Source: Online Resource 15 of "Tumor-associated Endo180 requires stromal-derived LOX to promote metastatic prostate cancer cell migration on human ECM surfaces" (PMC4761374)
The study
The authors film metastatic prostate cancer cell lines on plastic, collagen, and decellularised extracellular matrix (ECM) laid down by human fibroblasts or bone osteoblasts. They test what Endo180 and matrix crosslinking do in how the cells move.

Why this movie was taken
It belongs to the knockdown experiment. PC3 cells (human, from a bone metastasis) stably carry an shRNA vector against Endo180; scrambled-shRNA cells were filmed as controls. The caption says the substrate is ECM from human HCA2 dermal fibroblasts, but the file numbering is offset by one, so it could instead be the osteoblast-ECM companion movie. Single greyscale panel, apparently transmitted light; no fluorescent marker is shown, although the vector contains coral GFP. Cells adhered before filming. One frame every 30 min for about 24 h, 48 frames; no printed clock or scale bar.

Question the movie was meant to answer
What shapes do PC3 cells with Endo180 silenced take on this matrix, and how, if at all, do they move over a day?

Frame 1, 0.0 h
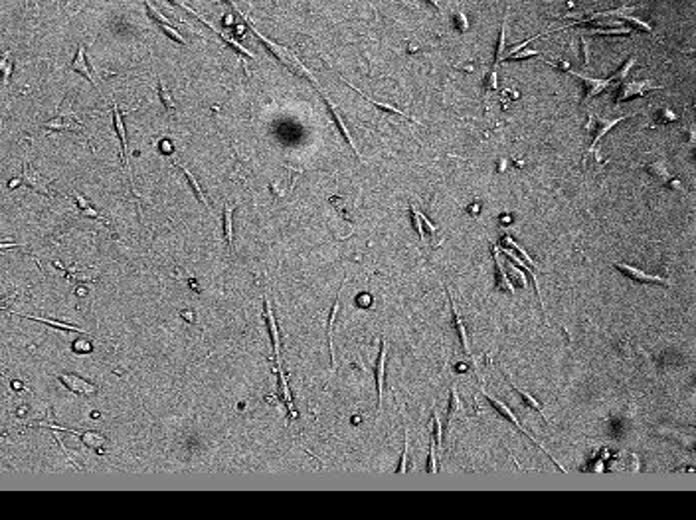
PC3 cells are metastatic prostate carcinoma cells that crawl by pushing out actin-driven protrusions, gripping the matrix through integrins, then contracting with actomyosin to release and retract the rear. Here they sit on a decellularised matrix rich in fibrillar collagen and fibronectin, whose fibres can guide cells along their length. Endo180 is a recycling endocytic receptor that binds and internalises collagen; in other cells it has also been linked to Rho–ROCK–myosin contractility, which helps dismantle adhesions at the rear. Silencing it tests whether these cells can still polarise, detach their tails and travel on this matrix.

The cells have already attached and most are polarised along one axis: slender spindles with a thickened body tapering into thin processes, some several body lengths long. Many neighbours share a roughly similar orientation, which probably reflects contact guidance, although the matrix fibres are not resolved. A few cells are broader or multipointed, and some spindles lie side by side in small groups. Scattered compact, refractile cells are poorly spread; they could be mitotic, loosely attached or dying. One frame cannot separate a migrating spindle from one stretched and anchored at both ends, nor show how completely Endo180 is silenced in each cell.

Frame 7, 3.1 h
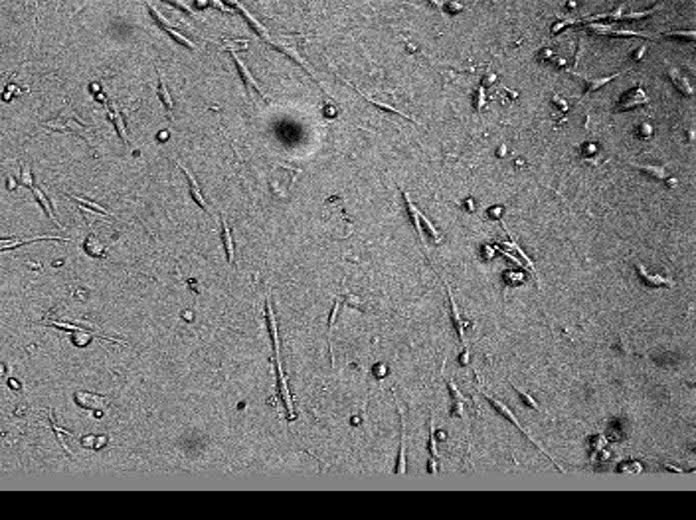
The Endo180-silenced cells mostly remodel in place, and mitosis is already the commonest large change. In the upper left, a spindle shortens at 0.5 h, is two spheres lying along its old axis at 1.0 h and respreads by 2.6 h. The forked cell above it rounds by 2.6 h and is double at 3.1 h. A central sphere doubles by 1.0 h and gives way to a flattened cell, and near the lower left a broad cell is a sphere at 2.0 h and a pair by 3.1 h. In other cells, focal adhesions are taken apart at mitotic entry (PMC9106588).

Other roundings stay open. The cell on the right that begins with a forked lower end narrows over about two hours and is a ball by 2.6 h, with a thin strand, probably a retraction fibre, briefly left behind. A lower-central spindle is a sphere by 3.1 h, and two cells round in the small side-by-side group. Near the top, a fully stretched spindle is gone between 1.5 and 2.0 h, with a compact sphere beside its upper end, perhaps collapse or detachment.

A spindle near the upper left advances about a body length along its axis, while the long lower-central spindle stays put. Travel looks limited so far; only the scrambled control could attribute that to Endo180 loss.

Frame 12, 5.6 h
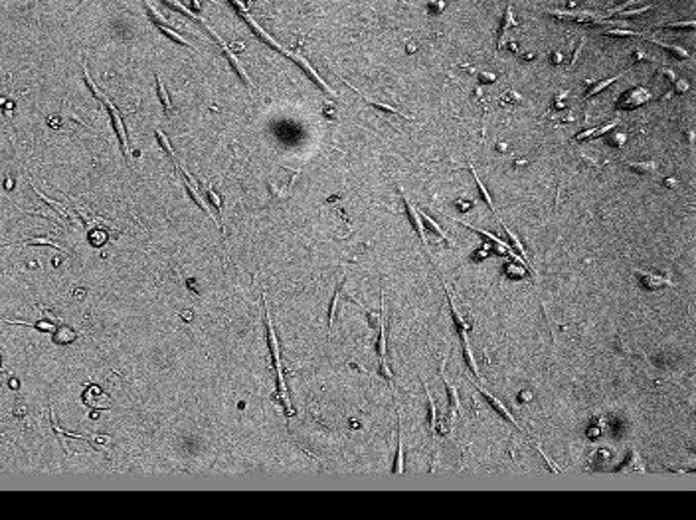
Several of the rounded Endo180-silenced cells turn out to be in mitosis, and their daughters quickly rebuild polarity on the matrix. The forked cell on the right splits by 3.6 h; its daughters separate and stretch into neighbouring spindles by about 5 h. The lower-central sphere also doubles at 3.6 h and gives way to slender spread cell material along the local spindle axis. Respreading within one to two hours suggests that integrin adhesion and protrusion still work, probably with matrix fibres helping set the axis. One division looks abnormal: a broad lower-left cell is a pair at 4.1 h, shows three rounded lobes at 5.1 h, then a single curled outline at 5.6 h, as if cytokinesis were irregular.

Movement is patchy but real. A rounded cell just above the small group, which had reached into it with a thin process at 3.1 h, becomes a spindle by 4.1 h and climbs about a body length up the axis, away from the group, by 5.6 h. On the left, a lower spindle draws up beside its neighbour, while the long lower-central spindle remains anchored.

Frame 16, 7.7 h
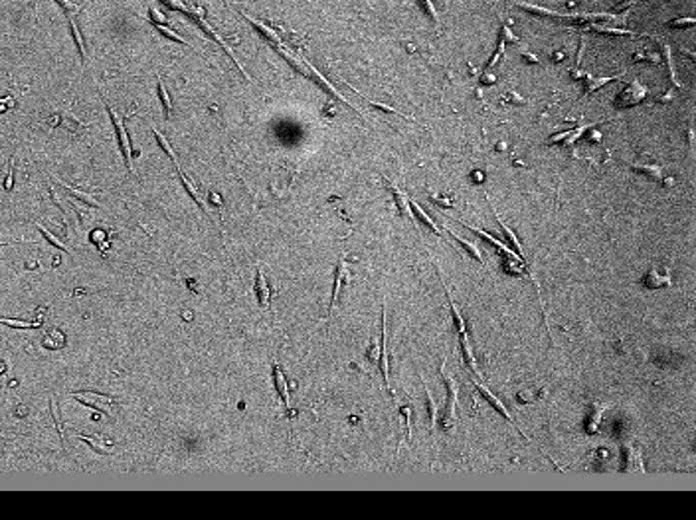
The Endo180-silenced cells are releasing and sliding along their shared axis. The long lower-central spindle, apparently anchored until 6.6 h, becomes two short, thick cells near its former ends by 7.1 h. With no rounding seen first, it was probably two cells joined end to end that recoiled under actomyosin tension when their contact gave way; a fast division or tearing of one cell remains possible. The earlier reading of it as one anchored spindle is therefore doubtful. A long upper-left spindle likewise parts at 6.1 h, its upper piece moving away along the same line; it had formed when a newly divided cell stretched out against its neighbour, so this too is probably a broken end contact.

Adhesion keeps cycling too. Above the central cluster, the spindle that had climbed away shortens and becomes a sphere by 7.7 h, its long tether lost, before division or detachment. Beside the cluster, compact cell material respreads into a spindle by 6.1 h. The lower-left cell that had shown two, then three lobes flattens into one broad outline by 6.1 h and lengthens, with no boundary between daughters resolved; cytokinesis may have failed, though overlapping daughters could look the same. Silencing has not abolished end release or repolarisation.

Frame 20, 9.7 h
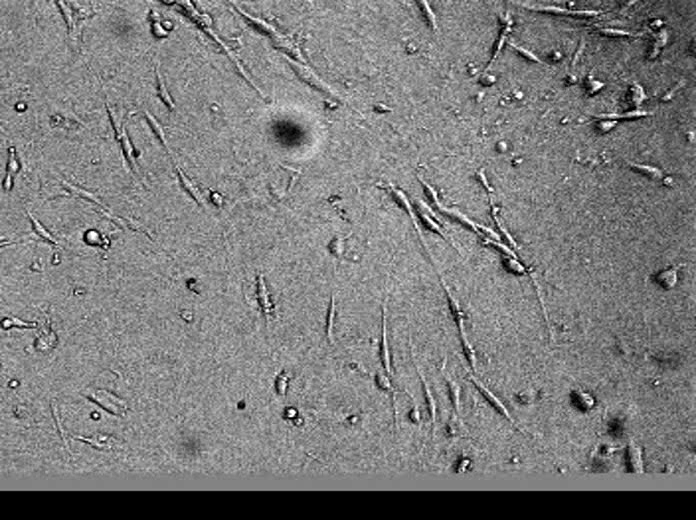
The Endo180-silenced cells are still completing division and re-entering the aligned population. The sphere above the central cluster, left open earlier as dividing or detaching, was mitotic: it splits at 8.7 h, the daughters separate by 9.2 h, and by 9.7 h they appear to be elongating in line with the spindle below. A lower-central spindle rounds at 8.2 h and is a pair by 8.7 h; one daughter begins to respread while its sister stays compact, so adhesion recovers at uneven rates.

Movement continues, mostly along the axis and often without net travel. In the cluster, a spindle lying end to end with its neighbour draws back to lie beside it by 8.7 h, and a compact cell nearby stretches out and joins the chain. Below, a central spindle pulls in and re-extends its thin ends while its body hardly moves, and a rounded body slips past toward its lower end. In the upper-right group, a spindle pivots and shifts sideways, so guidance is not absolute. Integrin-based grip and actomyosin contraction probably remain sufficient for these short moves; whether they are weakened needs the control.

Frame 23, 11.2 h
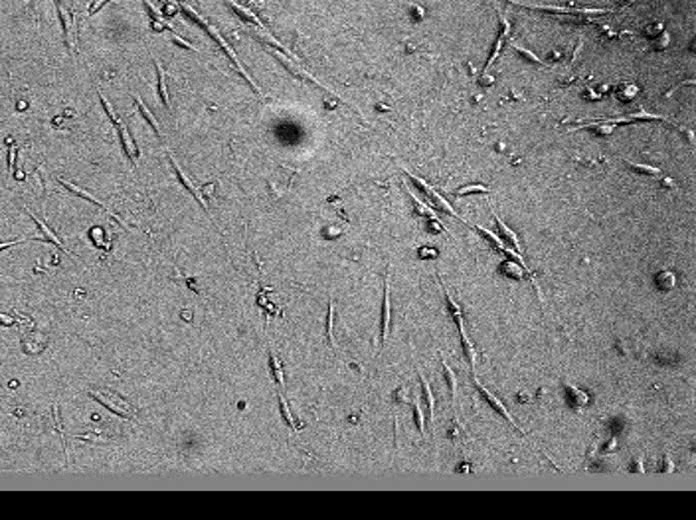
The Endo180-silenced cells keep cycling through rounding, division and respreading, with short moves between. The lower-central daughters, one of which lagged at 9.7 h, have both regained polarity and lie end to end as slender spindles by 10.7 h. At the left of the central cluster, elongated cell material collapses into two spheres by 10.2 h; the lower one appears double at 11.2 h, fitting cytokinesis, while the other stays compact.

New daughters can also change direction. The upper daughter of the division above the cluster, which had stretched into the chain, lets go by 10.2 h and shortens; probably the same cell is a crescent lying across the local axis by 11.2 h, as if a broad front had replaced its spindle polarity. The central spindle whose body had stayed put now moves up its axis, about half its length by 10.2 h, leaving the rounded body behind.

Not every rounding ends well: a spindle left of centre becomes a ball at 10.2 h, then an irregular, knobbly mass, perhaps apoptotic blebbing or a disordered division.

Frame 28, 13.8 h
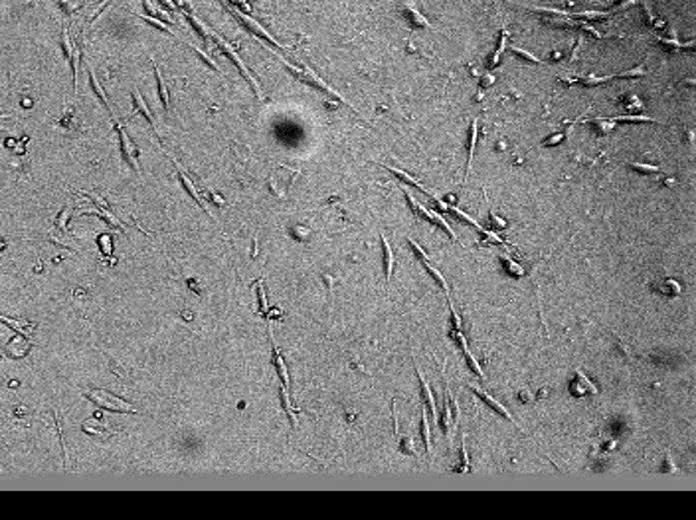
The Endo180-silenced cells are both dividing and making sustained, directed moves. A spindle in the centre glides steadily up its own axis from 11.2 to 13.3 h, covering most of a body length without rounding, so its front grip and rear release are coordinated. The crescent above the cluster turns back into a spindle by 11.7 h and leaves its neighbours across the prevailing axis, so it can repolarise and migrate without following the aligned chain.

Division adds to that chain. The double sphere below the cluster separates by 11.7 h, and its daughters lie end to end as slender spindles by 13.8 h. Just below, a chain cell rounds at 12.8 h, appears double at 13.3 h and is elongated again by 13.8 h, probably respreading along the same matrix track.

The knobbly mass left of centre, which I suspected was apoptotic, yields a spindle by 12.8 h beside a compact body, so an irregular division with unequal respreading now looks more likely.

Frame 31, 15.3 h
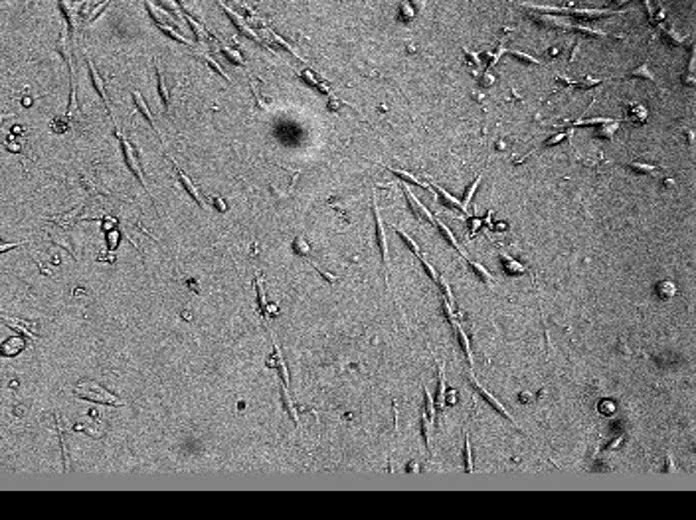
The Endo180-silenced cells continue to couple division with axial migration, and mitosis appears to spare the local alignment. Near the top, the long spindle gives up its spread shape by 14.8 h, leaving a ball on a thin tether, then appears double along the original axis at 15.3 h. The tether is probably a retraction fibre; in other cells such residual adhesions help orient the mitotic spindle, which could explain this. The compact cell just above it at 14.3 h gives way to paired spindles, probably another division.

The central spindle lengthens and advances farther up its axis. The cell above the cluster, probably the one that had left, comes back about a body length, mostly between 14.3 and 14.8 h, and meets the chain at an angle. It can therefore reverse, and its speed is uneven. A lower spindle now touches the chain's tip, joining by end contact.

A spindle in the lower group and a cell at lower right round up, outcome open. The cluster's edge holds an irregular knot of compact cells, perhaps dying or dividing.

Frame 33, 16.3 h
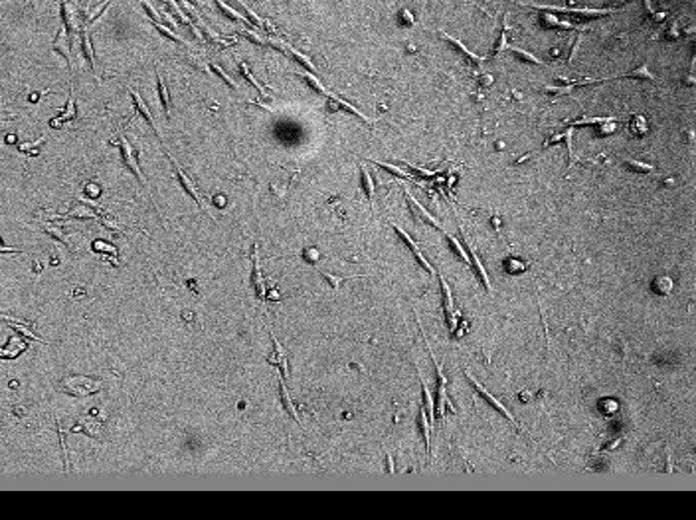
The Endo180-silenced cells are finishing divisions and rebuilding the aligned chains, while end contacts between neighbours keep breaking. Near the top, the doubled cell was dividing: its products stretch into spindles that lie end to end along the original axis by 16.3 h, so respreading takes under an hour here. In the lower group, the rounded cell gives way to spread material by 15.8 h, and a long thin process reaches up the axis by 16.3 h.

The lowest cell of the central chain lets go of the spindle it had joined and becomes a ball at 15.8 h, then a knobbly cluster, either a blebbing division or early apoptosis. The central spindle moves farther up its axis but shortens, probably because its rear retracts faster than its front extends.

The compact knot shifts toward the cluster's upper spindles, leaving one round body behind; neighbours may be pulling it. The lower-right sphere stays round, so a delayed mitosis or poor attachment remains possible.

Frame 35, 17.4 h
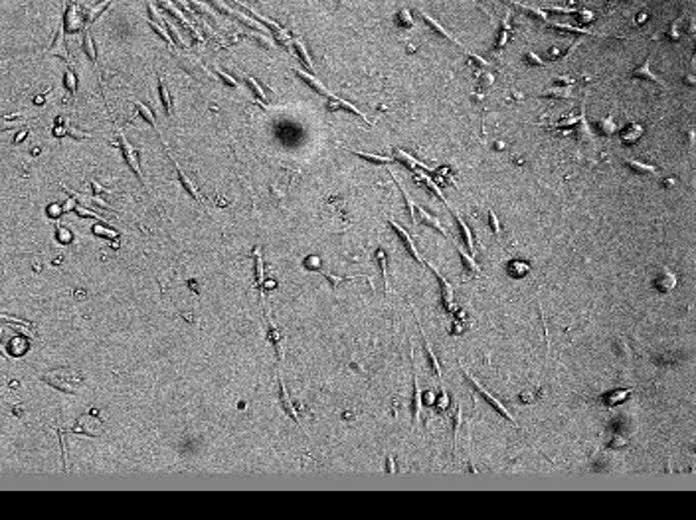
The Endo180-silenced cells are rearranging their chains by sliding past neighbours, and one long run reverses. The central spindle, which had climbed its axis since before 11.2 h and reached the cluster's left edge, turns back after 16.3 h: it moves down slowly, then probably becomes the round-headed, tailed cell about a body length lower by 17.4 h. If this is one cell, its front and rear have swapped roles. In the central chain, two side-by-side spindles shift in opposite directions along their axis and lie nearly end to end by 17.4 h, so grip and rear release still work under crowding.

In the lower group, one spindle moves up the axis and two adjoining spheres appear by 17.4 h, either new daughters or two neighbours rounding together. The lower-right sphere breaks into a knobbly mass at 16.9 h, then is an elongated body, which favours a late, blebbing division over simple poor attachment, although two daughters are not resolved. A compact cell beside the chain respreads into a short spindle. The knobbly cell at the central chain's tip remains fragmented after about an hour, making apoptosis somewhat more likely.

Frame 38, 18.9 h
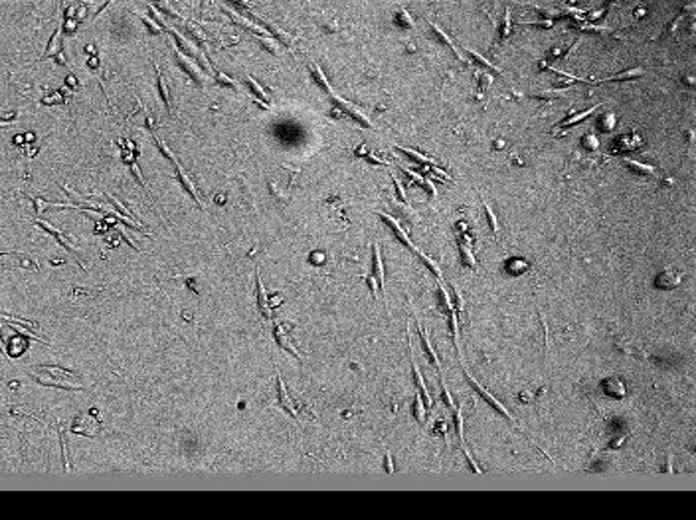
The Endo180-silenced cells are finishing several mitoses and rebuilding longer end-to-end chains. The knobbly cell at the central chain's tip, which I thought might be apoptotic, was more likely dividing: by 18.4 h a thin process reaches down from it, and by 18.9 h slender spindles there link the chain to the lower spindle. The adjoining spheres in the lower group likewise give way to aligned spindles, leaving one compact body.

Just right of the chain, a spindle retracts into a ball by 18.4 h and appears double along its former axis by 18.9 h. On the left, a spindle rounds within half an hour, becomes knobbly and starts to elongate. The forked cell at upper right becomes a long spindle by 18.4 h, lying across the central axis, so polarity does not require that alignment.

The sphere right of the chain lobes at 17.9 h but is round again, perhaps blebbing or failed cytokinesis. The lower-right body also re-rounds, weakening my late-division reading.

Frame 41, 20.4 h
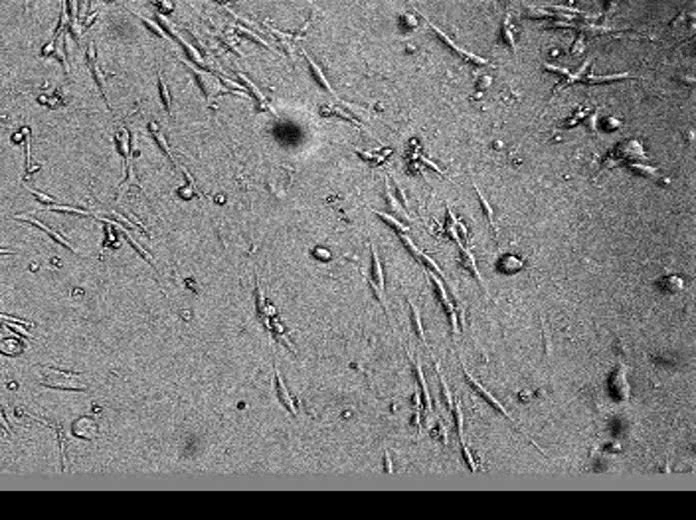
The Endo180-silenced cells keep dividing, and their products rejoin or swap chains. At upper right, a sphere beside the round cells appears double at 19.4 h and gives way to flattened material by 19.9 h, fitting division with quick respreading; the spindle next to it rounds and turns knobbly, outcome open. Just right of the chain, the cell that had doubled stretches into a slender spindle by 20.4 h, supporting the division reading. On the left, the knobbly cell becomes two elongated bodies, and a round pair moves apart and starts to elongate.

The cluster loses its parallel spindles as several collapse into a compact knot. One lower spindle escapes, probably travelling about a body length down the axis to meet the newly stretched cell by 19.9 h, so departure can be fast.

End contacts remain temporary: the chain separates from the lower spindle by 19.9 h, while a lower-group spindle slides upward. The central sphere is oval at 20.4 h, perhaps entering anaphase.

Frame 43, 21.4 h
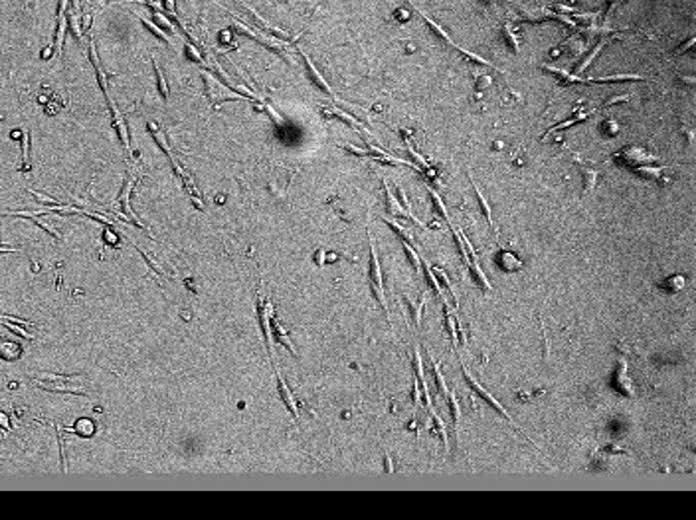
The Endo180-silenced cells are mostly in a recovery phase: compact cells regain adhesion and polarity, extending the chains. The central sphere was indeed dividing, being two by 20.9 h, but its daughters remain compact at 21.4 h. The sphere at the tip of an upper-left spindle doubles at 20.9 h and is elongated along the same axis by 21.4 h, so daughters respread at very different rates.

The collapsed knot above the chain respreads mainly between 20.9 and 21.4 h into spindles bridging the upper and central chains, leaving one round body. Its collapse was thus largely reversible, through division or temporary detachment. Knobbly cells right of the chain and at upper right also stretch into spindles, making death unlikely there.

Contacts still turn over: a left-hand cell joins the spindle above, while the lowest spindle of the lower group is gone within half an hour. It lay at the edge of the field, so it may have crawled out of view, retracted or detached; the spindle it touched stays behind. A broad lower-left cell rounds by 21.4 h, so mitotic entry or detachment continues.

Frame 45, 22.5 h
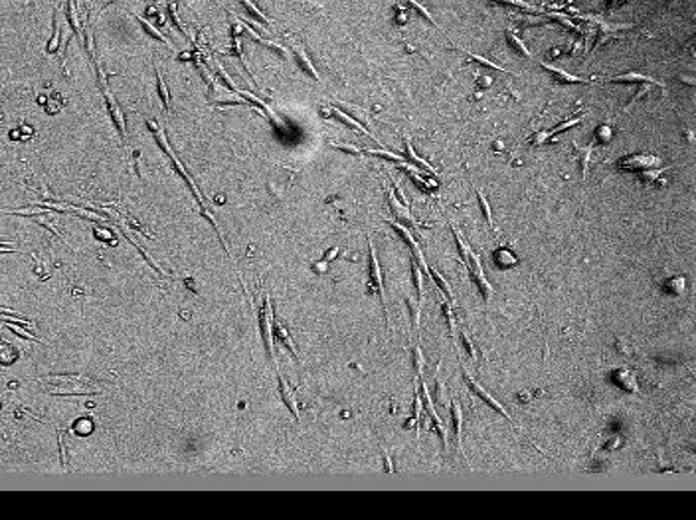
The Endo180-silenced cells remodel their chains mainly by breaking and re-forming end contacts. The spindle bridging the upper and central chains releases its lower end by 22.0 h, draws up into a compact mass, and has partly elongated beside the upper spindles by 22.5 h. This rapid recoil suggests that actomyosin tension and rear release persist. At upper right, two pairs of end-to-end spindles also part by 22.5 h.

Links form too: left of centre, the beaded chain smooths and lengthens by 22.0 h, sending a thin process that nearly reaches the lower group by 22.5 h, probably along a matrix fibre.

In the upper-left chain, a thickened cell rounds by 22.0 h and appears double at 22.5 h, probably dividing. One of the slow central daughters begins to elongate while its sister stays compact. The small far-left spindle collapses into round bodies in the last half hour; division, detachment or death all remain possible.

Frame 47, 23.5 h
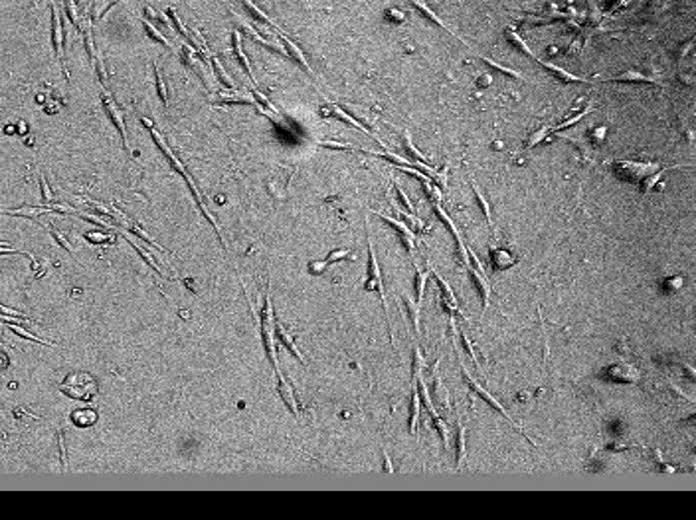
The Endo180-silenced cells are still re-forming contacts as the film ends. The cell that recoiled into the upper chain sends a thin process down from a round body by 23.0 h, and by 23.5 h a thick, elongated cell lies along nearly the line it had left and meets the same spindle pair it had let go of. Its lost contact was thus reversible within about an hour and a half, and its new protrusion probably followed the same matrix track or a retraction fibre left on it. The central chain's top cell separates from those below, and the process from the left-of-centre chain still stops short of the lower group.

In the upper-left chain, the doubled cell gives way to aligned spindles, supporting division. At lower left, the long-rounded cell widens into an oval, perhaps starting cytokinesis, while the flat cell above it rounds up.

Over the day, these cells stayed mostly spindle-shaped and mainly made short, axial, often reversed moves. Motility persists; whether silencing reduced it requires the scrambled control.

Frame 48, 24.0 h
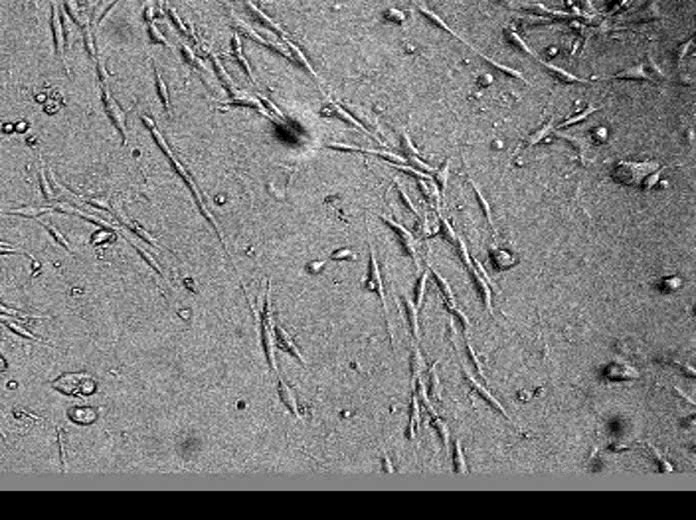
The Endo180-silenced cells are still trading contacts through axial sliding and tail retraction. The long cell that had just rejoined the spindle pair slips down its axis, opening a gap behind it bridged only by a thin strand, while its front stays beside its neighbour. Its rear adhesions probably gave way under actomyosin tension. A compact body next to the gap turns rounder and knobbly, outcome open. Lower down, a beaded chain cell lengthens, while the lowest spindle pulls in its long trailing tip, so extension and retraction occur side by side.

The two slow central cells, linked by a thin bridge at 23.5 h, are now apart and shorter. If they are sisters, this could be late abscission, though a broken contact would look the same.

At lower left, the oval cell holds two bright lobes but shows no furrow, so cytokinesis stays unproven. The cell above it extends a point at one end while a rounded body stands out at the other, too lopsided for ordinary mitotic rounding; blebbing or an overlapping small cell could explain it.

